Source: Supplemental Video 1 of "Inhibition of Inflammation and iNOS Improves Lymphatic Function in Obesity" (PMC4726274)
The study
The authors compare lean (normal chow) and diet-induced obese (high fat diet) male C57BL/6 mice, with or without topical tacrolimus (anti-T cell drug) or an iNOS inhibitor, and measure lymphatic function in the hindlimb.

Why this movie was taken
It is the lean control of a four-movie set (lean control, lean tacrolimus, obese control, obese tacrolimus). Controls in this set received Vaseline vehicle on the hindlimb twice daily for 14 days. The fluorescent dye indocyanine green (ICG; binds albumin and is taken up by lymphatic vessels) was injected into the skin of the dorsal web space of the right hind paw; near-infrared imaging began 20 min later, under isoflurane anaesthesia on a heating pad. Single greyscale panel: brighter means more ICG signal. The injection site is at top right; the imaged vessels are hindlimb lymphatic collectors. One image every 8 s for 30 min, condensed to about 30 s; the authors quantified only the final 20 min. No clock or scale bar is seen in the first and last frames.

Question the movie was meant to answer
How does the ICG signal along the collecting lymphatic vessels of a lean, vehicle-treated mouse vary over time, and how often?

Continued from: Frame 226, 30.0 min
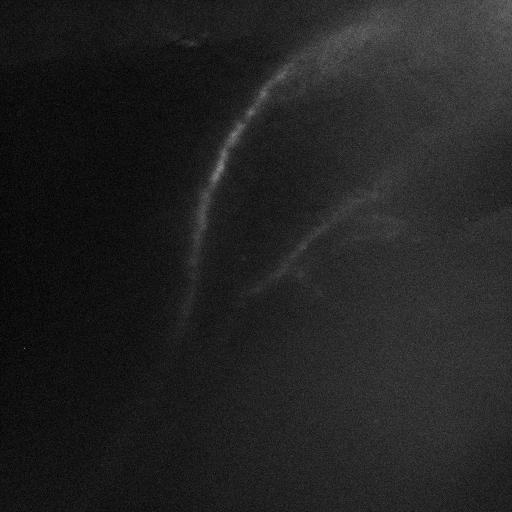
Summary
Lymphatic collectors in this lean hindlimb moved ICG-labelled lymph away from the paw in local, repeated cycles of emptying and refilling. In such vessels generally, lymphatic muscle contracts around valved lymphangions; here contraction and valve closure are inferred from where dye is lost and held.

The inner collector cycled first. Its curve was lowest at about 0.1, 0.8, 1.5, 2.3, 2.8, 3.5, 4.0, 4.8 and 5.5 min, with ever less dye, until labelled supply probably ran out. The outer collector stayed loaded without visible emptying for the first 5.7 min, then its proximal stretch emptied 17 times, at about 5.9, 7.5, 8.5, 9.9, 11.3, 12.0, 13.6, 14.3, 15.6, 17.7, 19.1, 20.1, 22.0, 23.3, 25.5, 27.2 and 29.4 min. A typical event removed about half the dye for 8–16 s, while the stretch nearer the paw often gained about 10%. The thin branch's arch also emptied and refilled repeatedly, passing dye to its limb and toward the inner collector, most clearly at 24.9, 26.4, 28.0 and 29.7 min.

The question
Answered for this animal, within the limits of sampling. ICG rises and falls locally, and each vessel keeps its own timing. The inner collector's low points averaged 40 s apart (30–50 s), or 1.5 per minute, until about 5.5 min. The outer collector's emptyings averaged 1.5 min apart (0.7–2.1 min); in the final 20 min, the period the authors quantified, 13 occurred, about 0.65 per minute. The arch was nearly empty about 15 times after 6.7 min, at intervals of 0.7–3.3 min, ending with a steadier run of 1.5–1.7 min. These are minimum rates, because 8 s sampling can miss twitches lasting seconds. Wild-type mice in another near-infrared study averaged about one pulse per minute in the lower limb, with wide spread (PMC4789262). One lean limb says nothing about obesity or tacrolimus.

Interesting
1. The outer collector's emptyings became visible only at about 5.9 min, just as the inner collector's dye ran out. It may have acted first as a full conduit, or its contractions may have been too small to see; a link with the inner vessel is a guess. The timing is clear, its cause uncertain. Repeat injections, or pressure and diameter measurements during the first minutes, would test this.

2. In several outer-collector events (5.9, 7.5, 11.3, 12.0 and 13.6 min) the proximal stretch dimmed more, or earlier, than the stretch above it, and the deficit then moved toward the paw as the vessel refilled. Contraction might spread against flow, as isolated rat mesenteric lymphatics are normally biased to do (PMC12148206), or refilling may simply proceed in series. Confidence is low at 8 s sampling; imaging at several frames per second, with calcium reporters in lymphatic muscle, would separate these.

3. The thin branch's loop lost dye through the recording while the arch became fullest from 25 min on. Its tip brightened slightly whenever the arch emptied, so loop and arch probably exchange lymph. A paw-side streak, already faintly present in the first minutes, was clear again as the arch refilled at 26.7 min. The main feed may have shifted from loop to paw side, or the loop's dye may simply have run out. Confidence is moderate to low; photoactivated tracer in each part, plus whole-mount valve staining, would map flow.

